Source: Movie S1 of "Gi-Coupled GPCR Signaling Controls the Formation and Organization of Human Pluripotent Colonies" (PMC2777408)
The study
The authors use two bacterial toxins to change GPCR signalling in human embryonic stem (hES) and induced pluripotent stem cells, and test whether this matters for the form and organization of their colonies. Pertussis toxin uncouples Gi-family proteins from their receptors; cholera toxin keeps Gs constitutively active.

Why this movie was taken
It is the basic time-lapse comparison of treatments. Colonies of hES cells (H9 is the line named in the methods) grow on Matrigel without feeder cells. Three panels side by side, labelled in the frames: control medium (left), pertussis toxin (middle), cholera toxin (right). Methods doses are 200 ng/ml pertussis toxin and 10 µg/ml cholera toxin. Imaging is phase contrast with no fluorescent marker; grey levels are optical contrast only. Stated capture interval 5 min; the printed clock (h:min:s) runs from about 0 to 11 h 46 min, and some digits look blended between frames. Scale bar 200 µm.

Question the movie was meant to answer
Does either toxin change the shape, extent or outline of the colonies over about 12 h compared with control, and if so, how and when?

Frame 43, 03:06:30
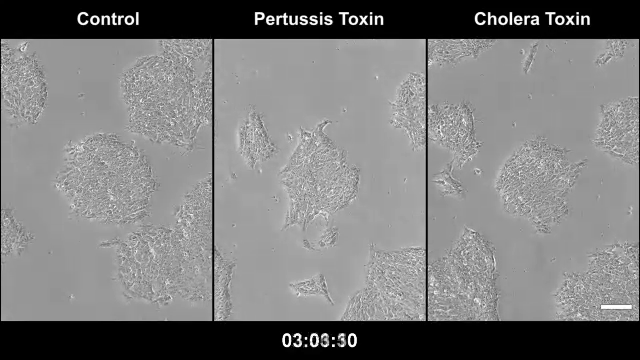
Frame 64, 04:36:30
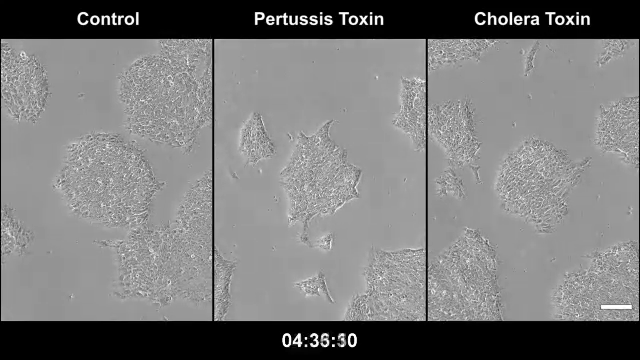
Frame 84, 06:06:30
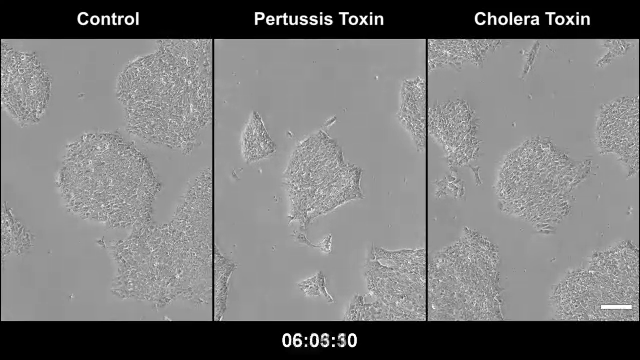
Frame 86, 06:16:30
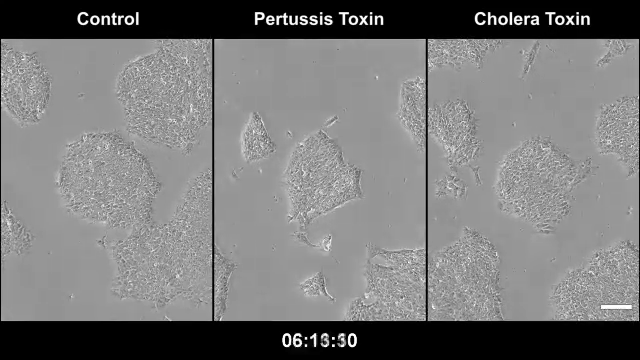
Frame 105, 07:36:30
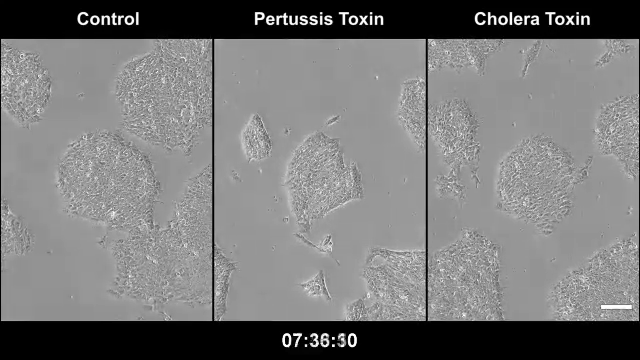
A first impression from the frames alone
Lost footprint may become height: the small colony appears to thicken as it shrinks. Frames: the small colony changes from a flat fan of distinct elongated cells to a compact oval with coarser, brighter texture and a stronger edge halo. The facing flank of the main colony also gains a smooth, bright margin. No large shedding of cells is visible. Inference: cells may be piling up or becoming taller, so Gi signalling could help keep hES colonies as spread monolayers. Phase contrast cannot measure height, and a focus change could add to the effect.

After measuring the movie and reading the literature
Toxin-treated stem cell colonies shrink and probably thicken
In one movie of human embryonic stem cells with Gi signalling blocked by pertussis toxin, a small colony loses almost half of its footprint and gains a brighter rim, which fits the thickening that the same paper had already measured by confocal microscopy.

Human embryonic stem cells normally grow as flat colonies. The first reader suggested that a small colony treated with pertussis toxin trades footprint for height. Height cannot be measured in phase contrast, and no time-lapse confocal data exist for these colonies. The visible change is real, and the source paper had already measured thickening in others.

The small colony changes from a splayed fan of elongated cells to a compact oval. Its area falls by 44% and that of the main toxin colony by 15%, while the control and cholera main colonies grow by 21% and 29%. All three whole toxin colonies shrink; of three cut by the frame, two shrink and one grows. The bright left rim strengthens in 5 of 5 measurable toxin colonies, from 12.9 to 30.2 grey levels in the small one, and weakens in 5 of 5 cholera colonies. Only one control group was measurable on that side; it stayed flat. So "facing the small colony" is not special. "Coarser" texture was not supported, and alignment of cells fell unsteadily.

A single focus shift is an unlikely main cause. One speck beside the small colony keeps its bright peak and width, although three others changed, and the rims of two colonies in one field rise at different times on fixed rows. A minor focus contribution remains possible.

The rim should not be read as height: it reports the edge, and its time course differs from that of area. On whole contours the small colony's rise is later than on the fixed rows, so I do not rest any claim on that timing.

Thickening becomes well supported through Figure 4 of the paper: about 15 against about 9 µm, with nearly doubled nuclear density and nuclear volume not significantly different (values read by eye). The 0.56 area ratio predicts about 1.8-fold thickening at constant volume, of the same order; the main colony's predicts only about 1.2-fold. Proliferation and apoptosis were unchanged, which argues against cell loss, though cells cannot be counted here.

The abstract says "dense, multi-layered conformation", and the discussion and Figure 8 repeat it. That Gi signalling keeps colonies spread is the authors' own conclusion; how it does so is untested here. Movie S2 is a different assay. The nearest later work, GPR123 knockdown, also gives dome-shaped colonies and failed scratch closure, but with loss of pluripotency. What is left as new is a rim time course in two colonies, sensitive to method. The finding is sound but already in the paper, so it scores low.

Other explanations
1. Focus change. For: toxin-panel background falls from 166 to 145 grey levels; of four hand-picked specks, three faded, moved or changed, and even the stable one lost half of its dark side lobe (-28 to -14). Against: that speck, beside the small colony, keeps its bright peak (57, 50, 57) and nearly its width, with at most 1 px of drift; on fixed rows the halo is half-risen at frame 29 in the small colony and frame 89 on the main flank in the same field. As the main cause about 0.06; a minor contribution is not excluded.
2. Edge steepening and rounding of border cells with no extra height inside. For: halo reports the edge only and in the small colony leads the area loss. Against: Fig 4 measures thicker, stacked interiors. It probably contributes to the halo (0.7); as the sole change about 0.09.
3. Cell loss. For: cells cannot be counted. Against: no large shedding; apoptosis unchanged in the paper. About 0.05 as the main cause.
4. Compression or display scaling. Panels to the side do not show the rise. About 0.02.
5. The neighbouring colony shapes the facing flank. Left halos rise in 5 of 5 toxin colonies, facing or not. About 0.03.

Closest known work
PMC2777408 (opened; the source): same cells, toxin and conclusion; confocal thickness and density measured, as the first reader proposed. It does not follow one colony before and after. New beyond it: only a per-colony halo and area time course.
PMC9856511 (opened at search words): GPR123 knockdown in human pluripotent cells; colonies change shape by day 2, become dome-shaped by day 4, and fail to close scratches, with a proposed Gαi link and citing the source. Same: upward growth and impaired closure. Differs: knockdown, days, enlarged cells, pluripotency lost.
PMC8517024 (opened at search words): Plexin-B2 and actomyosin tension in hES colonies; no pertussis toxin result in the passages seen.
Searches found no other direct match.

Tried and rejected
First segmentation took in the clock strip and merged colonies. Control main merges with its neighbours from about frame 37, so it was cropped in checks, and in a check it is a merged group. Ring-percentile halo showed no rise (small 7 to 6, main 10 to 9): it pools bright and dark sides outside a narrow halo; replaced by contour-normal profiles, which also ran on the other panels. Mean brightness above background was dropped because the panel background drifts. Automatic speck detection picked up cells; of four hand-picked specks only one was stable. Coarse/fine texture showed no consistent change. The early halo rise in the small colony depends on the rows chosen.

